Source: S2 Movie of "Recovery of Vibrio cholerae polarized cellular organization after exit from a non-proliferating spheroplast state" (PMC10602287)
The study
The authors work with Vibrio cholerae, normally a curved rod-shaped bacterium. Growing it with L-arabinose turns it into spherical, non-proliferating cells with a deficient cell wall (spheroplasts). They wash the sugar away and use live video-microscopy to follow cell shape and internal organization.

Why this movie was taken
It is part of the basic description of spheroplasts after L-arabinose removal, with no antibiotic added. Cells are N16961 derivatives (exact strain not given for this movie) on an agarose pad of M9 minimal medium at 30°C. Left panel: bright-field, each image reconstructed from a stack of 32 focal positions. Right panel: fluorescence of the same field, taken at one focal plane. Green is YGFP in the cytoplasm; red is mCherry exported to the periplasm, the space between the inner and outer membranes. One frame every 5 min, 92 frames, so about 7.5 h. No clock or scale bar is visible in the frames seen.

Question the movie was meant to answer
After L-arabinose is removed, what happens over time to the cell's shape, and to its cytoplasm and periplasm?

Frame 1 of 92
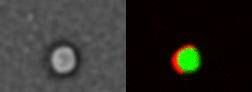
This single Vibrio cholerae cell has lost its shape-keeping structure. A Gram-negative cell normally holds its rod form with a thin peptidoglycan mesh lying in the periplasm, between inner and outer membranes. In V. cholerae the periplasmic filament protein CrvA biases wall growth so that the rod curves (PMC7695739). When the wall is deficient, turgor and membrane tension round the cell up, and the dense cell body in bright-field is accordingly almost circular, with no long axis, curvature or division constriction.

The envelope is still compartmentalized. YGFP fills a compact, round cytoplasm that matches the bright-field body, so the inner membrane is retaining its contents, while exported mCherry stays outside it and has not leaked away, so the outer membrane is holding too. The periplasm is lopsided: mCherry forms a thick crescent along one flank and is barely detectable opposite, so the outer membrane has probably lifted away from the inner membrane on one side. V. cholerae spheres made with wall-targeting antibiotics also gather their periplasm into one compartment that pushes the cytoplasm aside (PMC4401780).

With L-arabinose gone, the experiment asks whether this cell can resume growth, rebuild its wall and recover a rod shape. That is a demanding task, because it probably has to re-establish an axis without an intact wall as template.

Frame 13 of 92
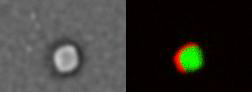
The cell is still in a lag about an hour after the first frame: it keeps its compartments intact but shows no clear net growth, elongation or division. A walled V. cholerae could probably have grown substantially in that time, so this cell may be limited by envelope repair or by recovery of its metabolism; the images cannot tell which. Its outline has become slightly less circular, with faintly flattened sides and blunt corners, and the YGFP-filled cytoplasm follows the same contour. That could reflect uneven stiffness as new wall is inserted in patches, but the change is too small to call recovery of an axis.

YGFP remains confined and mCherry still lies outside it, so neither membrane has failed. The mCherry crescent stays on the same flank with similar thickness and nearly the same total signal, so the swollen periplasm is a stable, lopsided compartment and is neither filling nor draining yet. The cell's slight displacement is shared by nearby specks, so it is drift rather than motility.

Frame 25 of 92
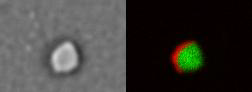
The cell seems to be leaving its lag: its dense body has enlarged by roughly 15% and is breaking its round symmetry. Over this hour the blunt corners sharpened gradually, and one end now tapers while the opposite side stays broad. The two sharpest corners sit at the two ends of the mCherry crescent, where inner and outer membranes separate, so they are probably the borders of the swollen periplasm. A fluid envelope under turgor would relax back to a sphere, so patchy wall growth or a stiff outer membrane may help hold them, but the corners alone are weak evidence for new wall. The YGFP-filled cytoplasm follows the taper, so the cell body itself is deforming, still without a rod axis or constriction.

YGFP dims progressively. Growth may dilute it, but the enlargement looks too small to explain the whole drop, so bleaching probably adds to it. mCherry instead holds nearly steady until the last ten minutes or so, when both markers dip together, which fits a focus shift better than loss of periplasmic protein. YGFP stays confined and the mCherry crescent remains on the same flank, which argues against lysis.

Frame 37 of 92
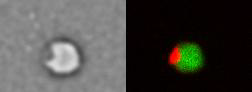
The cell is gathering its periplasm from a long, shallow crescent into one short, deep pocket while its cytoplasm broadens modestly. The inner membrane beneath the mCherry goes from convex to flat over the first half hour, then curves inward, leaving a bright-field notch flanked by a cytoplasmic horn. mCherry fills that notch, so it is a periplasmic space of low optical density, presumably still spanned by outer membrane, and not a loss of cell material.

As the pocket's edges draw together, the inner membrane is probably coming back into close apposition with the envelope, perhaps tethered by new peptidoglycan, and displacing periplasmic contents into the remaining gap. Inward bending suggests little pressure difference across the inner membrane there. After recovering from a brief dim frame at the start, mCherry covers about a quarter less area, is more intense within it, and has a slightly lower total. The same protein is therefore being packed into a smaller, deeper space, and nothing here calls for continued export, although the brightest part of the pocket is saturated.

The corners at the old crescent's ends become the lips of the pocket, as expected if they mark where the two membranes part. No rod axis or lysis is visible.

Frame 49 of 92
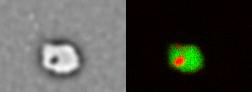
The cytoplasm is reclaiming the space that the swollen periplasm held. Over about half an hour, cytoplasmic arms extend around both sides of the mCherry pocket and meet on its outer side, so the bright-field notch becomes a round, low-density body ringed by cytoplasm. YGFP now reaches roughly where the pocket's outer edge lay, so the inner membrane is refilling an existing envelope more than the whole cell is enlarging. YGFP is dimmer there, probably because this new cytoplasm is thin.

Once surrounded, the pocket shrinks and its mCherry area contracts. It could be a sealed vacuole lined by inner membrane, or an invagination still open to the periplasm above or below the focal plane. Faint mCherry along a newly indented flank would fit drainage through such an opening, but does not prove it.

The refilled side then pushes out a blunt corner. Cytoplasmic growth is probably driving this, against an unevenly stiff envelope; there is still no clear rod axis.

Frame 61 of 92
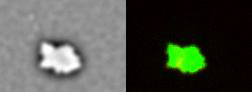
The cell has emptied its swollen periplasmic pocket and resumed active growth, but in several directions at once. The bright-field cavity fades within about 20-30 minutes. The mCherry spot outlasts it, flattening and overlapping with YGFP before dwindling to a trace, as if the pocket collapsed into a thin remnant. Its contents are redistributed, not destroyed: as the spot fades, a weaker mCherry haze rises over the rest of the cell and along its outline, while the summed mCherry does not fall. The pocket has therefore probably drained into the narrow periplasm around the whole cell, which shows as a haze where that layer lies above and below the cytoplasm. This favours a connection to the periplasm over a permanently sealed vacuole.

YGFP then brightens strongly and fills the refilled side almost evenly. Bleaching cannot reverse, so renewed protein synthesis is likely, although focus or display saturation may exaggerate it.

Meanwhile the cell enlarges modestly, its corners become lobes and the clefts between them deepen; late on, smaller bumps appear on the side opposite the old pocket. This suggests growth against a patchily stiff envelope, probably with local wall synthesis. In E. coli, giant protoplasts regenerating their walls also pass through irregular shapes, some with three or more poles (PMC6463199). These clefts are not yet evidence of division.

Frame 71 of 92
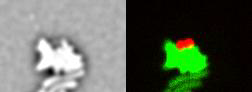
The outer membrane is now ballooning away from the cell, making a new periplasmic compartment in the cleft between two lobes. mCherry appears there as a small spot about ten minutes into this interval, becomes a round bleb within five minutes, gains a second adjoining bulge about five minutes after that, then holds steady. The YGFP boundary beneath it is not pushed deeply inward, unlike in the earlier pocket, so this is mainly outward blebbing, probably where outer membrane is weakly anchored to the wall. While the bleb fills, over about 15 minutes, the mCherry haze over the rest of the cell and the last internal trace both drop to near background. The bleb is therefore probably collecting labelled protein already spread through the periplasm, with no need for new export. Clearing the first pocket was not a lasting cure, but this time the swollen compartment lies outside the cell body. Retained mCherry argues against rupture.

The lobes lengthen slightly and sharpen, but this cell forms neither a rod axis nor a septum. The curved, dimmer YGFP rods now touching it come from outside the field; they are not its progeny. Their rapid advance suggests a growing microcolony, and thus conditions that permit proliferation, though their history is unknown.

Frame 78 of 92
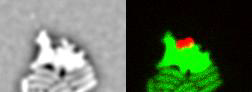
The cell is concentrating its growth into its existing lobes, most clearly the one beside the mCherry bleb. That lobe lengthens slowly for the first ten minutes or so, then at a faster, fairly steady pace over the last 25, becoming a finger-like projection about as wide as the neighbouring rods along its shaft, with a broader part below the tip. The bleb and cell body barely move, so this is real extension and not pushing by the crowd. Such a projection probably needs side walls stiff enough to resist rounding up, which suggests local wall synthesis and perhaps the start of a rod-like axis. The opposite basal lobe and the far flank's corner also extend, so growth remains branched, and no septum is visible.

The bleb keeps nearly the same size and mCherry signal, so its outer membrane is stable and net filling has stopped.

The rods multiply and pack against the cell, showing that the pad supports rapid growth. The recovering cell's limit is therefore probably its own disordered envelope. The dark gaps along this contact lack both markers, so they are spaces between cells, not new periplasmic pockets.

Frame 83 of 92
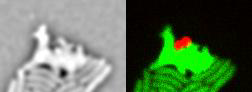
The cell keeps growing as a branched body, with new surface going mainly into its projections. Over these 25 minutes the lobe beside the bleb lengthens steadily and modestly, its shaft staying narrow, but bright-field shows a side bump near its tip. It is therefore not yet a clean rod, and its growth probably still follows local patches of stiff wall. On the far flank, a shallow step deepens into a narrow cleft as the corner beside it rises into a small finger. No mCherry appears in this cleft, so it is probably a fold of the whole envelope rather than another swollen periplasmic pocket; nothing yet shows it to be a septum.

The mCherry bleb tilts deeper into its cleft without clear filling or loss, consistent with an intact outer membrane carried by the changing lobes. YGFP also stays confined. The neighbouring rods lengthen and fan out along the cell's base; the basal lobe spreads with them, so crowding may now be helping to shape that side.

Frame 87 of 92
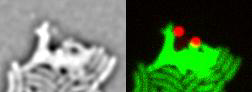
The outer-membrane bleb is coming apart into two bodies. It holds its shape for about five minutes, then its inner bulge swings outward along the long lobe, and within another five minutes two separate round mCherry spheres appear and then persist. One lies beside the lobe near its tip and the other stays against the cell body. Rounding fits membrane-bound, pressurized compartments, perhaps vesicles pinching off, though a thin tether could be invisible.

Weak mCherry remains in the vacated cleft, with clear edges. Protein free in the pad should disperse, so outer membrane may still span the cleft and hold dilute periplasm. The spheres' much stronger signal suggests they do not mix freely with it. The earlier "adjoining bulge" was therefore probably a second, largely separate compartment.

On the far flank, cytoplasm closes over the narrow cleft, leaving a small gap without mCherry: probably neighbouring projections meeting, not division. The long lobe extends only slightly, while YGFP stays confined and the body spreads among the crowding rods.

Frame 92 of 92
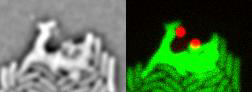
The cell ends the movie still growing by branching, with no rod axis or septum. The tip of its long lobe opens from a side bump into a distinct fork in the last five to ten minutes, so extension is now split between two directions, probably following separate patches of new wall. The far-flank corner rises over about 15 minutes into another finger. Adjacent rods swing upright alongside it, so crowding may help shape it, and a closely pressed rod could contribute some of the outline. The basal lobe also lengthens along the microcolony.

The small gap on that flank almost disappears from YGFP but stays visible in bright-field, so cytoplasm probably overlies a remaining cavity or fold.

Both mCherry spheres keep their size, signal and close contact with the cell, and the cleft stays weakly labelled. The compartments are therefore stable, but release as free vesicles is unproven. After about 7.5 hours, growth and cytoplasmic integrity have outpaced recovery of shape.

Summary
A Gram-negative cell keeps its shape with a peptidoglycan wall in the periplasm, which also helps hold the two membranes in register. This spheroplast starts round, with YGFP confined to the cytoplasm and an mCherry crescent marking periplasm swollen on one side. For about two hours it changes little. By 3 h the crescent has gathered into a deep pocket. By about 3.6 h cytoplasm surrounds the pocket, and by 5 h it has almost disappeared, its mCherry has spread thinly over the whole cell, YGFP has brightened and the cell has become lobed and larger. Growth has resumed, probably with local wall synthesis, though the wall is not labelled. From about 5.2 h a new periplasmic bleb swells between two lobes, and within about 15 minutes the mCherry elsewhere in the cell falls to near background. From about 5.6 h rods from outside the field arrive and multiply. One lobe lengthens into a finger from about 6 h. Near 7.1 h the bleb resolves into two mCherry spheres. At 7.6 h the cell is large, branched and undivided, its cytoplasm still enclosed.

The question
The movie answers partly. After L-arabinose removal, this cell goes from sphere (frame 1) to notched body (37), lobed mass (61) and branched form (83, 92). Its cytoplasm stays continuous, refills the space once held by periplasm and expands into the projections. Its periplasm gathers from a crescent into a pocket (1-37), is surrounded and drains across the cell (44-62), then collects in an external bleb (63-66) that becomes two spheres (85-92). The movie does not show return to a rod or division. The companion movies suggest that it stops at an intermediate stage: in S1, labelled by the authors as recovery with periplasmic engulfment, a cell passes through similar pocketed, lobed, blebbed and branched forms, and dividing rods then arise from its branches. One cell, one fluorescence plane and no wall label leave frequency, depth and mechanism open here.

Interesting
First, the cytoplasm encloses a periplasmic pocket before strong growth begins (frames 37-61). Clearing it may restore membrane apposition and favour growth, or renewed growth may clear it. It is probably not essential, because the cell in S8, labelled as recovery without engulfment, stays round longer, then branches and makes rods. The later spread of mCherry suggests that the pocket was, or became, open to the periplasm. Three-dimensional imaging with membrane dyes, plus photobleaching of periplasmic mCherry, would test this.

Second, one bleb collects nearly all the visible periplasmic mCherry within about 15 minutes and later becomes two bright spheres beside a weakly labelled cleft (63-92). The outer membrane may be shedding excess material as vesicles. In S1 and S3 a similar bleb also empties the rest of the cell, then stays behind as branches without visible mCherry grow on, which fits shedding. Separation in this plane is clear; release is not. Electron tomography or photobleaching one sphere would reveal any tether.

Third, this cell branches without visible septa while nearby rods multiply. Growth may have recovered before a single axis or correctly placed division. Crowding is not needed for branching, since cells in S1, S3 and S8 branch with no neighbours in contact. Where the new wall goes remains unknown. Fluorescent D-amino acids with labelled MreB and FtsZ, following many spheroplasts until they divide, would show how branches become rods.

